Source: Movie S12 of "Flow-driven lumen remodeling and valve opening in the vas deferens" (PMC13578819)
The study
The authors expose the vas deferens, the duct that carries sperm, in living, isoflurane-anaesthetised adult male mice. They apply phenylephrine (PE), an adrenergic drug, to the duct surface as a timed stimulus and image the tissue and the activity of several kinases in its smooth muscle, which has a longitudinal and a circumferential layer.

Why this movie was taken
It is part of a set following one kinase at a time after PE. This mouse carries a FRET biosensor for Rho-associated kinase (ROCK), with a CFP donor and a YFP acceptor. Intravital two-photon imaging, CFP excited at 840 nm. Hue shows the FRET/CFP ratio, the readout of ROCK activity; brightness shows FRET-channel intensity, reflecting biosensor level. No colour key is in the frames; warm colours conventionally mean a higher ratio, but the text does not say so. Single panel. The printed clock runs from 10 to 120 sec, taken to be time after PE, over 56 frames (about 2 s apart if evenly spaced). No frame from before PE is included. Scale bar 100 µm.

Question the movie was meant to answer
Does the ROCK biosensor signal in the smooth muscle change over time after PE, and if so when and where?

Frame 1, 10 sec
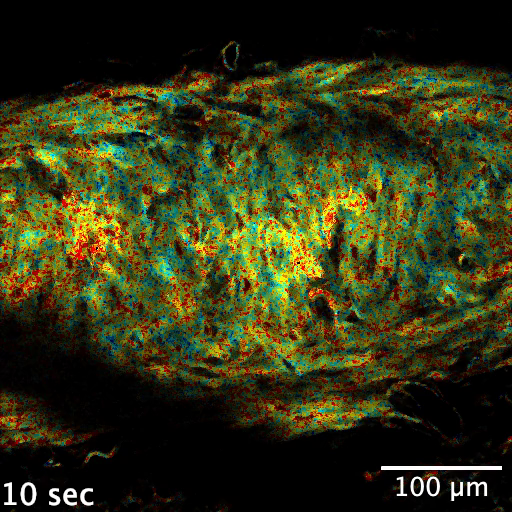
The vas deferens drives sperm along its lumen by contracting a thick muscular wall, and this optical section grazes that wall. Smooth muscle cells run along the duct at both flanks, probably the outer longitudinal layer. Between them, many cells run across the duct axis, as expected where the section cuts deeper into the circumferential layer. The thin-walled ring outside the duct is probably a small adventitial vessel.

Normally, sympathetic nerves release ATP and noradrenaline to trigger contraction. PE mimics the noradrenaline arm: α1-adrenoceptors raise calcium through Gq, and myosin light-chain kinase then switches on myosin. A second arm, RhoA and ROCK, inhibits myosin phosphatase and so sustains force at a given calcium level. It is already known to matter here: mouse vas deferens expresses ROCK-2, and ROCK inhibitors reduce contractions to PE [PMC3749770]. The biosensor asks when that arm engages, and in which layer.

At 10 sec, the muscle shows a mixed, mostly intermediate FRET/CFP ratio. If the usual colour convention holds, a few patches in the central muscle look higher, and the longitudinal bundles opposite the vessel may read slightly higher than most transverse muscle, but noise prevents a cell-by-cell reading. PE has presumably already reached the tissue, and without a pre-stimulus frame this cannot be called resting ROCK activity. Contraction cannot be judged from one frame either.

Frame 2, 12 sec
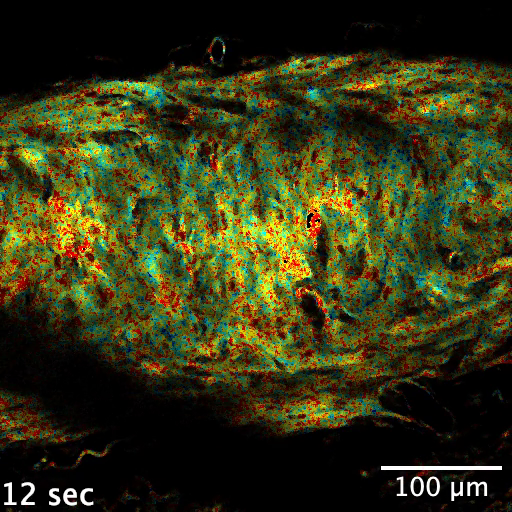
The muscular wall is carried about 10 µm along the duct axis, but it has not visibly contracted here. The longitudinal bundles, the transverse cells in the centre and the vessel outside the duct all move in the same direction by similar amounts, and the wall does not clearly narrow. Local shortening would draw landmarks toward each other, whereas this looks more like the segment being pulled or pushed as a whole. Contraction elsewhere along the duct could do that, since the smooth muscle is mechanically continuous, but breathing or settling of the exposed tissue could too, and two frames cannot separate them.

The ROCK biosensor hardly changes across the wall as a whole. The longitudinal bundles near the vessel gain some high-ratio signal, but one step this small could be noise or a slightly different section. The higher-ratio patches in the central muscle travel with the tissue, so they are fixed to particular cells rather than forming a spreading wave. A small spot beside a cleft is newly intense, but its masked, possibly saturated core makes it unreliable as local ROCK activation.

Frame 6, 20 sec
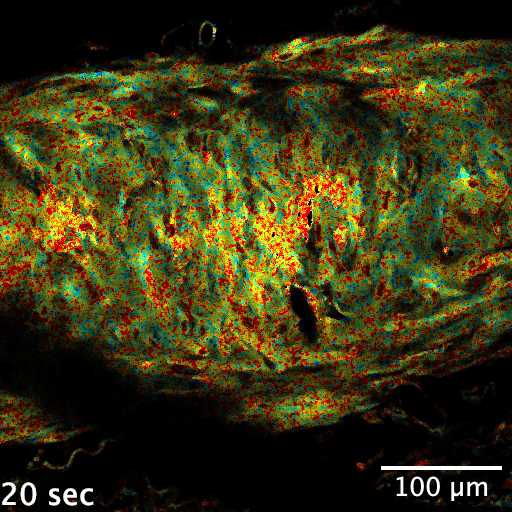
The ROCK biosensor now reads higher in both muscle layers, if the usual convention applies. Central, probably circumferential cells arching around the cleft gain ratio over successive frames, and the patches beside them fill in. The longitudinal bundles on both flanks and the rest of the transverse muscle gain more modestly, so this is a wall-wide rise rather than one layer's response. It would fit PE engaging RhoA–ROCK through α1-receptors. The arch is also the brightest tissue and contains masked spots, so its own size of change is uncertain, but dimmer muscle shifts the same way.

The wall also moves. Its flank near the vessel shifts outward by about 10 µm and the vessel by somewhat more, while the opposite flank barely moves, and a second cleft opens wider. Landmarks along the duct do not draw together but spread by about 1%, so local longitudinal shortening does not explain this widening. The duct has probably rolled or risen, exposing a deeper section, which could contribute to the apparent ratio change.

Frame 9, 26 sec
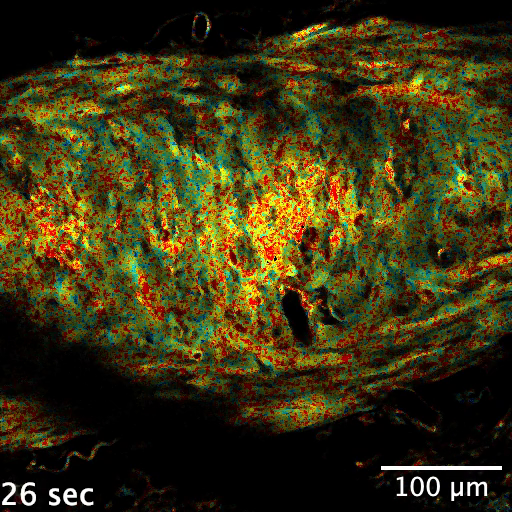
The ROCK biosensor goes on rising unevenly across the wall: high-ratio signal grows to 24 sec, then drops part of the way back at 26 sec. The central, probably circumferential patch gains most at 24 sec, while the longitudinal bundles also reach higher then and ease with it. Because both layers rise and dip together, the 26 sec dip is probably a small change of depth or recording rather than ROCK switching off. A still-building RhoA–ROCK response would fit. The narrow cleft within the arch disappears by about 22–24 sec, leaving a more continuous high-ratio patch, so part of the local rearrangement there is probably different cells entering the section.

The wall keeps widening, more slowly: its vessel-side flank moves outward about 3 µm and the vessel about 6 µm, while the opposite flank shifts outward only slightly. The large cleft and several other landmarks drift together along the duct without converging. A gap among the transverse cells opens. Local shortening is therefore not evident; continued rolling or rising is likelier, perhaps driven by contraction elsewhere.

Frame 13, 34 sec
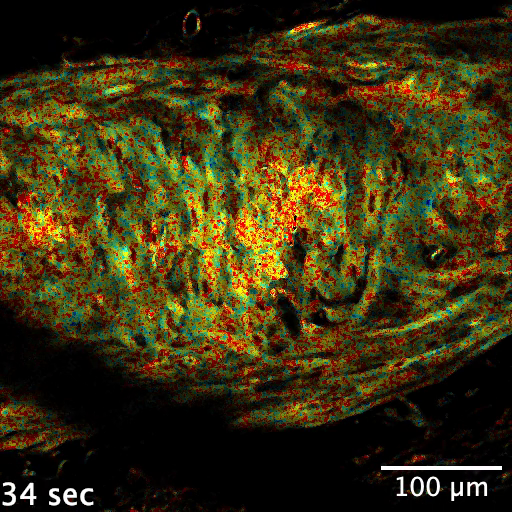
The ROCK biosensor climbs again to 30–32 sec and eases slightly by 34 sec. The central, probably circumferential patch fills in at 28–30 sec and then becomes less uniform. The longitudinal bundles near the vessel follow the same course, so the response is shared between layers. The masked spots also grow and shrink in the central patch over these frames, so its brief peak may partly reflect brightness or depth. The shared change in both layers is a better guide to RhoA–ROCK activity than the patch alone.

The outward movement of the vessel-side flank stops. Between 30 and 32 sec the vessel, the large cleft and the far ring-like structure shift a few micrometres the same way along the duct, again without local shortening. The section then changes sharply by 34 sec: the large cleft shrinks, and curved muscle bundles and a gap appear beside it. Different cells have probably entered the plane, perhaps because contraction elsewhere is lifting or turning the duct, so the ratio here is not followed within exactly the same cells.

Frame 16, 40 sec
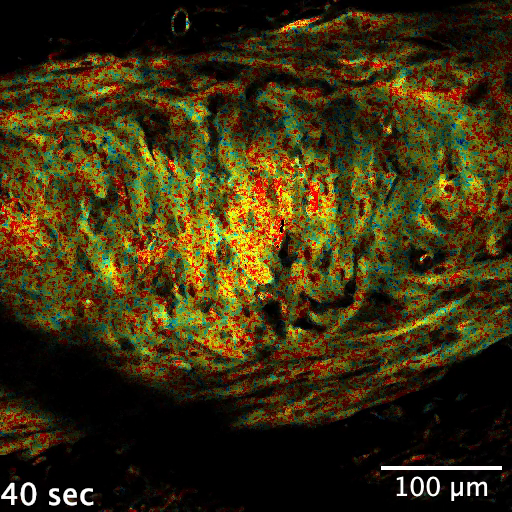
The ROCK biosensor rises a little further at 36–38 sec and slips back by 40 sec, in both layers together. In the central, probably circumferential muscle, high-ratio signal becomes denser beside the masked cleft at 38 sec and reaches somewhat farther among the neighbouring transverse cells. The longitudinal bundles on both flanks rise over the same frames and stay slightly above their 34 sec level. The main cleft and the notched edge beside it can be followed throughout, so partly the same tissue remains in view, which makes continuing RhoA–ROCK activity somewhat more credible than before. The patch is still the brightest tissue, however, and its outer part breaks up again.

The wall is again carried along the duct: the vessel, large cleft and far ring-like structure move about 9–12 µm the same way without converging. This steady drift suggests pull from elsewhere rather than local shortening. By 40 sec a curved gap lengthens between the transverse cells and the longitudinal bundles of the flank opposite the vessel. The layers may be sliding slightly against each other, but a small change of depth could equally expose this gap.

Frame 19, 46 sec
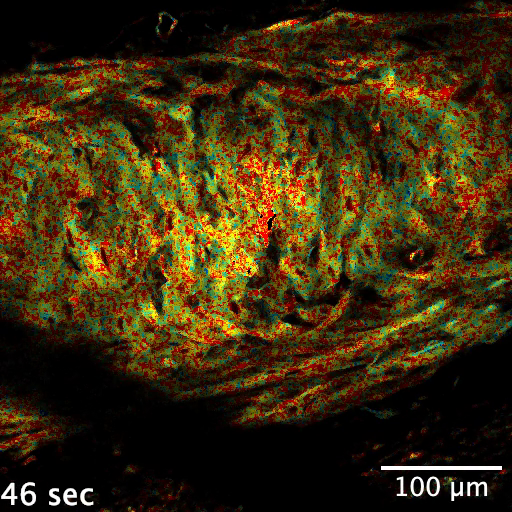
The ROCK biosensor steps up across the wall, again assuming the usual convention. From 42 sec high-ratio signal is denser in the central, probably circumferential muscle, in much of the remaining transverse muscle and, most clearly, in the longitudinal bundles near the vessel, where about half the area now reads high. The gain swings between frames but is still present at 46 sec. By then intermediate cells separate parts of the central patch, whose high-ratio share nonetheless stays steady, so its changed look does not show deactivation. RhoA–ROCK activity still building in both layers fits best, with depth change as the main alternative.

The wall keeps being carried along the duct, the vessel by about 12 µm and the cleft and far ring-like structure by about 8–10 µm, without converging along the duct. Pull from elsewhere still fits better than local shortening. The curved gap noted at 40 sec breaks up, while a curved bundle sharpens toward the opposite flank. This favours a changing depth over sliding between the layers.

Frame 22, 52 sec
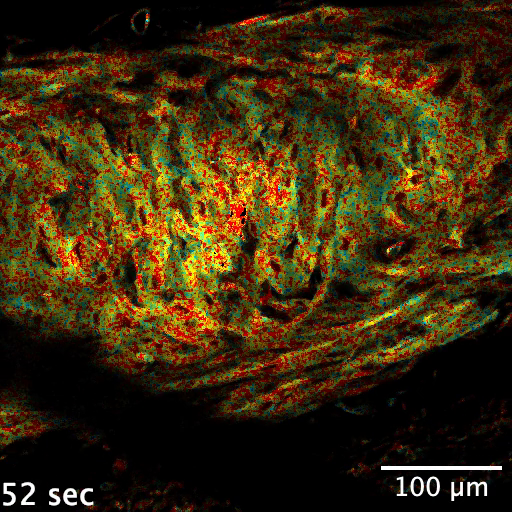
The central, probably circumferential muscle keeps its high apparent ROCK ratio while the surrounding muscle holds or edges up. High-ratio signal fills in again around the masked cleft by 50 sec. By 52 sec the patch has travelled with the cleft, slightly thinned. The longitudinal bundles near the vessel keep or slightly extend their gain, with more than half their area now reading high, and the transverse muscle between the cleft and the opposite flank rises at 52 sec. Continuing RhoA–ROCK activity in both layers fits, though the central patch itself has stopped climbing and remains the brightest tissue.

The wall's slide along the duct accelerates. The vessel, cleft and far ring-like structure move about 6–10 µm over the first 4 s, then about 13–14 µm in the last 2 s, without converging. Shortening elsewhere probably pulls this segment, though a breathing jerk or a slip of the whole preparation could cause the final jump. At 52 sec narrow gaps open among more oblique-looking transverse cells and the vessel outline becomes oval; depth change or shear could explain this, so local circumferential contraction is not shown.

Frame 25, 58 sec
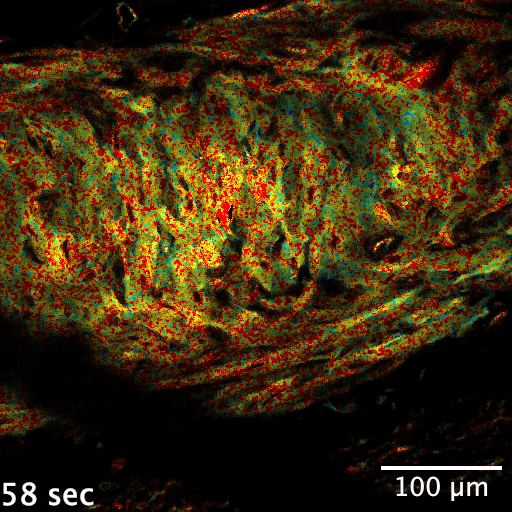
The central, probably circumferential muscle holds its higher apparent ROCK ratio without a further step up. The patch travels with the masked cleft, fills in slightly at 54–56 sec and thins again by 58 sec, no more than earlier frame-to-frame flicker. Because the cleft, the cell cluster beside it and the curved gap near the opposite flank can all be followed, largely the same tissue stays in view. That fits a maintained RhoA–ROCK signal better than a brief pulse, though this is still the brightest tissue. The longitudinal bundles show no clear matching rise.

The wall keeps sliding along the duct by about 8–11 µm, then slows in the last 2 s. It does not spring back after the 52 sec jump, which makes a breathing jerk less likely and a sustained pull from elsewhere more likely. The landmarks still do not converge. The vessel outline looks crimped at 58 sec, but this could be compression, its own constriction or a different section through it.

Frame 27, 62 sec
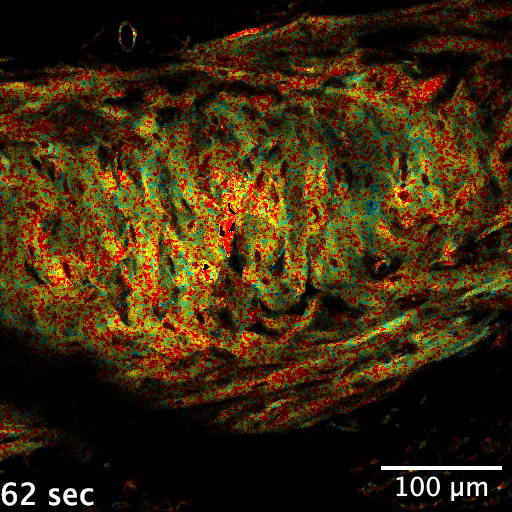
The whole segment of duct jumps sideways as a unit, and the central, probably circumferential muscle keeps its higher apparent ROCK ratio without a new rise. Until 60 sec the wall drifts about 4–7 µm along the duct. By 62 sec much of that drift is undone, and the vessel, cleft, ring-like structure and both flanks have moved about 13–17 µm toward the flank opposite the vessel. The wall does not clearly narrow, so bending or rolling driven by contraction elsewhere, or a breathing movement, fits better than local circumferential shortening.

The high-ratio patch fills in at 60 sec, then narrows beside the cleft while the masked pixels there multiply. Straighter transverse bundles appear nearby, so a depth change is likelier than ROCK deactivation. The longitudinal bundles show no sustained rise.

The vessel, still crimped at 60 sec, is a smooth oval at 62 sec. This favours compression or an altered section over the constriction I allowed at 58 sec.

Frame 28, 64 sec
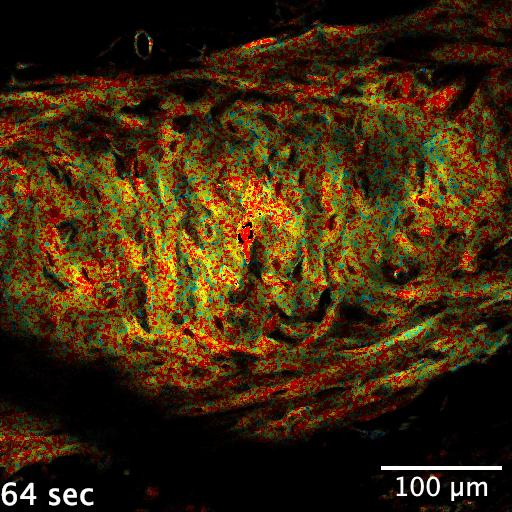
The duct segment springs back along its axis as one piece, reversing its earlier drift. The vessel, cleft, far ring-like structure and vessel-side flank all move about 13–15 µm opposite to the direction of the long slide, and a further 6–7 µm toward the opposite flank. Together with the 62 sec step, about 20 µm of drift along the duct is undone in 4 s. Distances between landmarks hardly change, so the muscle here neither shortens nor stretches. A sudden release of tension, bending driven by contraction elsewhere, a breath, or a shift of the whole preparation under the objective could all do this, and the near-rigid motion does not separate them.

The ROCK biosensor rises slightly across the wall, most in the longitudinal bundles opposite the vessel, though a single step like this is close to flicker. High-ratio signal fills in again above and beside the masked cleft, which supports reading the narrowing at 62 sec as flicker or depth change. The neighbouring masked hole shrinks, transverse bundles separate more distinctly and the curved gap near the opposite flank becomes interrupted, so the section has shifted slightly within the wall. Continuing RhoA–ROCK activity remains plausible but unproven.

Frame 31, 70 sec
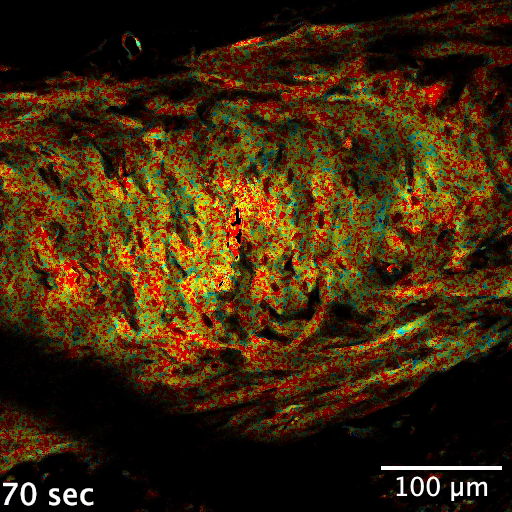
The smooth muscle keeps its raised apparent ROCK ratio, and the longitudinal bundles near the vessel gain further, to nearly two-thirds of their area reading high. In the centre, high-ratio signal thins at 68 sec and fills in again by 70 sec, now also among transverse cells on the side of the cleft away from the vessel and in a cluster farther along the duct. RhoA–ROCK activity building in more cells is possible. However, the long transverse bundles near the cleft give way to shorter, oblique profiles, the masked cleft narrows to a slit and the curved gap reopens, so different cells have probably entered the section there.

The segment resumes its original slide along the duct, by about 7–11 µm, after the backward steps at 62–64 sec, and keeps most of the sideways displacement. The pull along the axis has therefore outlasted that interruption, which fits a sustained load from elsewhere with a brief slip or release superimposed. The landmarks do not clearly converge. The vessel outline tilts and crimps again, favouring a changing section or compression over constriction.

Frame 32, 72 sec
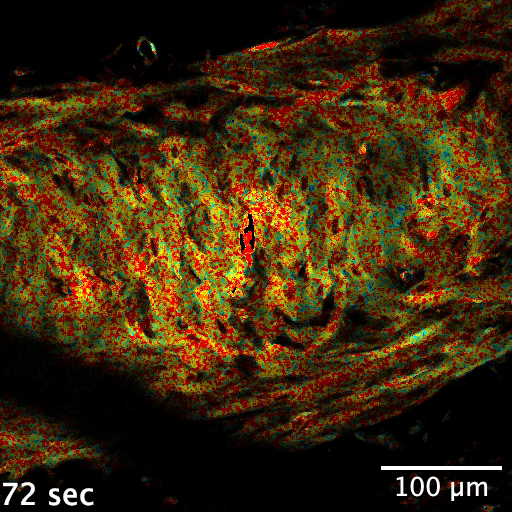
The segment again steps backward against its slide, about 12 µm along the duct and 5 µm toward the flank opposite the vessel, undoing more than the previous 6 s of drift. The vessel, cleft, ring-like structure and opposite-flank bundles all move by similar amounts, and their spacing does not change. This repeats the reversal at 62–64 sec. Intermittent release of a pull from elsewhere could explain it, as could a breath or a shift of the whole preparation; local shortening or relengthening does not.

The central, probably circumferential muscle keeps its higher apparent ROCK ratio without a further rise. The patch beside the masked cleft travels with it, and the high-ratio cells between the cleft and the curved gap remain. The cluster farther along the duct thins slightly and the longitudinal bundles dip a little, within the usual flicker. The cleft's masked core and its uniform high-ratio rim enlarge, but this very bright tissue may be saturated. Small gaps enlarge near the boundary with the opposite-flank longitudinal bundles, probably because the depth changed slightly.

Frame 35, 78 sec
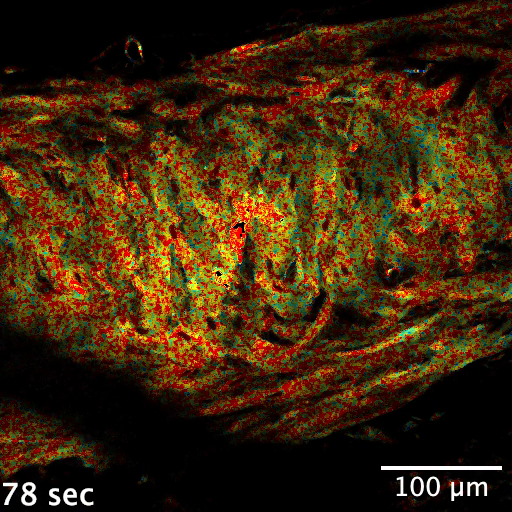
The ROCK biosensor edges up across the wall while the central, probably circumferential patch stays level. The longitudinal bundles recover from the 72 sec dip, and by 78 sec they and the transverse muscle farther along the duct read slightly above their 70 sec level. In the patch, high-ratio signal is densest beside the masked cleft at 74 sec, is more confined to the area above it at 76 sec, and fills in again there by 78 sec. The cleft's masked core shrinks over the same frames while the patch persists, so the high ratio does not simply follow the masked area. That modestly supports continuing RhoA–ROCK activity, although new masked specks nearby show that very bright tissue still limits the reading.

The segment returns to its original steady slide after the backward step at 72 sec, by about 2–3 µm every 2 s. The vessel, cleft and far ring-like structure travel about 8–10 µm without clearly converging, and the sideways displacement persists, so sustained pull from elsewhere still fits. By 78 sec an open slit extends from the masked cleft and the transverse bundles look longer and straighter, probably because the depth has shifted slightly.

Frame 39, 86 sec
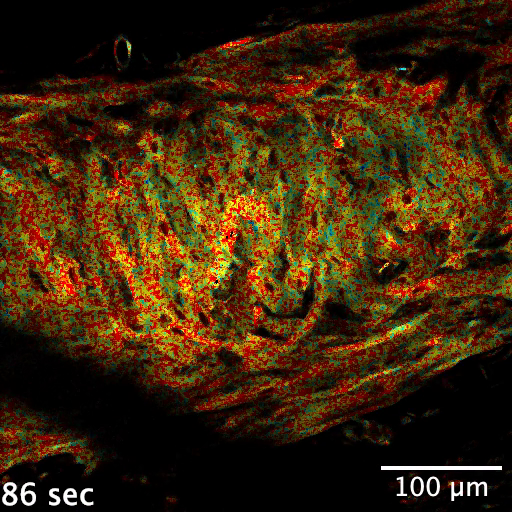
The central, probably circumferential patch keeps a raised apparent ROCK ratio but eases slightly, while transverse muscle between the cleft and the opposite flank reads higher than at 78 sec. The longitudinal bundles hold their raised level. The high-ratio arch over the cleft travels with it, while the masked spots multiply at 80–82 sec and shrink almost to specks by 86 sec. Because the arch outlasts them, its ratio is not simply a by-product of overbright tissue. The uniform rim at the cleft breaks up as they shrink, however, so that part probably was unreliable. Maintained RhoA–ROCK activity, now less concentrated around the cleft, remains plausible.

The duct's slide along its axis slows, with the vessel covering about 9 µm in 8 s, mostly before 82 sec. The cleft moves less, and the far ring-like structure edges toward the vessel side, so the segment may be pivoting slightly rather than purely sliding. Overall wall width barely changes. From 84 sec the curved gap joins a neighbouring slit and the far structure opens; a depth shift or shear between bundles could explain both, so local contraction remains unshown.

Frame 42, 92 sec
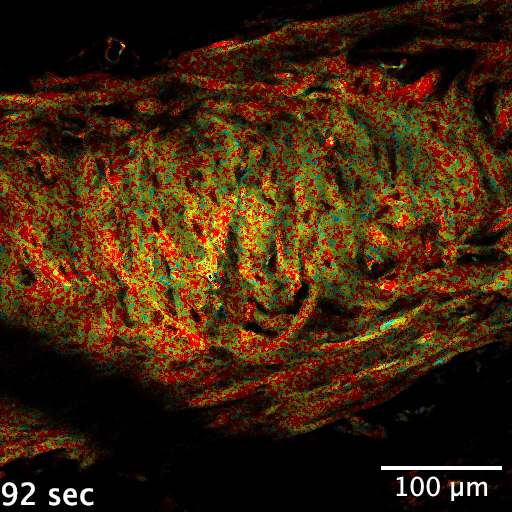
The central, probably circumferential muscle keeps its raised apparent ROCK ratio through 90 sec, but the high-ratio arch over the cleft loses its top by 92 sec. What remains is a strip beside the cleft and scattered pixels among transverse cells. The vessel outline turns irregular and patchy in the same 2 s, while straighter transverse bundles and a longer slit replace the arch. Different cells have probably entered the section, so this is weak evidence for ROCK switching off; a real decline would have to persist in the coming frames. The bundle bordering the curved gap, easy to follow throughout, keeps its mixed ratio, and the longitudinal bundles show no clear rise.

The segment keeps sliding along the duct, by about 6 µm at the vessel and curved gap and about 10 µm at the far ring-like structure. Tissue on the other side of the cleft moves away from it by a few micrometres, so the uneven displacement looks more like pivoting, shear or a depth change than uniform local shortening.

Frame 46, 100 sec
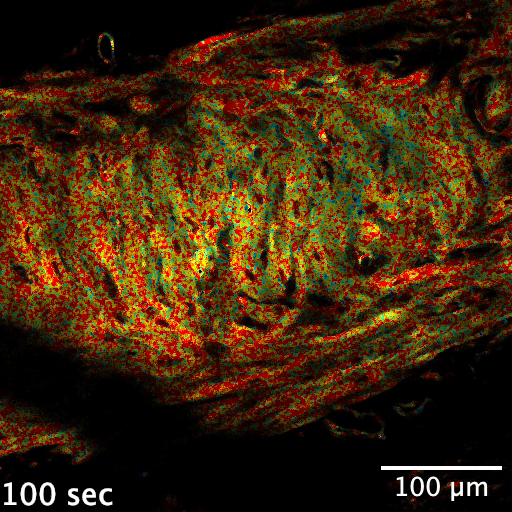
The high-ratio arch over the cleft returns at 94 sec, so the sudden loss of its top at 92 sec was probably a section change rather than ROCK switching off. It breaks up again by 96 sec, leaving a strong patch beside the cleft and more intermediate cells around it by 100 sec. The central patch has nonetheless drifted below its level of about 64–72 sec, so a slow easing of RhoA–ROCK activity there is possible, though changing depth or saturation remains an alternative. The rest of the wall does not ease: longitudinal bundles on both flanks stay the highest-reading muscle, and one near the far ring-like structure stands out from 94 sec as it also becomes brighter.

The duct slides about 4–8 µm farther along its axis without marked convergence, its slowest pace so far. The vessel outline alternates between irregular and oval every 2 s until 98 sec, so breathing may be adding small depth oscillations to the sustained pull. Two thin-walled outlines, probably adventitial vessels, sharpen beyond the opposite flank, while the bundle bordering the curved gap blurs by 100 sec; slight tilting or rolling could explain both.

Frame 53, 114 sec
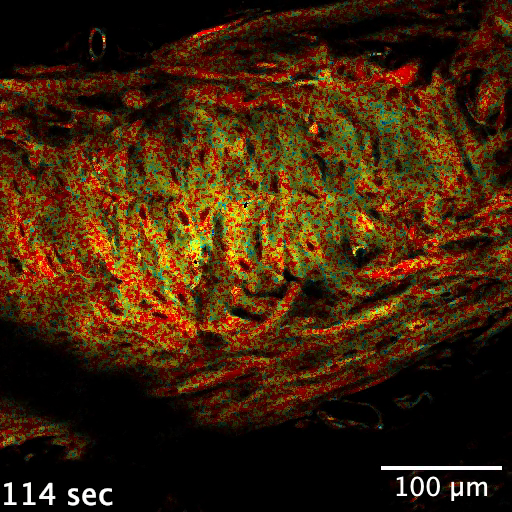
The ROCK biosensor creeps to a plateau across most of the wall while the brightest cells beside the cleft fall back. More than half the muscle now reads high, and the longitudinal bundles on both flanks read highest, at roughly two-thirds to three-quarters of their area; the bundle near the far ring-like structure is only the most conspicuous. Transverse muscle toward that structure stays intermediate. The brightest cells beside the cleft repeatedly read intermediate or lower from 104 sec, so brightness no longer coincides with the highest ratio. Local RhoA–ROCK deactivation is possible, but FRET-channel saturation could also lower the ratio beside those masked spots.

The slide along the duct nearly stops: the vessel travels only about 7 µm in 14 s. The opposite flank and its adventitial vessels move back about 7–8 µm, against roughly 3 µm at the vessel. Landmarks in this segment have drawn about 2% closer along the duct and 3% across it since about 70 sec. This would fit slow local shortening after the earlier stretch, but tilt, rolling or a changing section explains it equally well. The bundle bordering the curved gap sharpens again by 102 sec, so its blurring at 100 sec was a passing depth change.

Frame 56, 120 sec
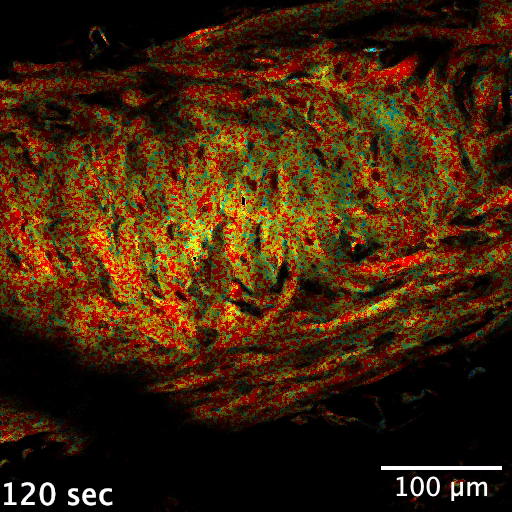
The smooth muscle ends the recording with the ROCK readout on a plateau: apart from a small wall-wide dip at 118 sec, neither layer clearly rises or declines. Longitudinal bundles on both flanks remain the highest-reading muscle. Transverse, probably circumferential cells are mixed, lowest toward the far ring-like structure, and the brightest cells beside the cleft still read intermediate or lower. RhoA–ROCK activity persisting in both layers is plausible, but without a baseline it cannot be attributed to PE. Much of the muscle now sits near the top of the displayed ratio range, so a small further rise could be hidden.

The duct nearly stops moving, with most landmarks staying within a few micrometres. The slight narrowing seen at 114 sec continues by about 3–4 µm at most, too little to establish circumferential shortening. The sustained pull has probably reached balance. The slit near the curved bundle becomes more upright from 116 sec and stays open, while the vessel outline tilts and partly breaks up by 120 sec, as do outlines beyond the opposite flank, probably through slight tilt or depth change rather than constriction.

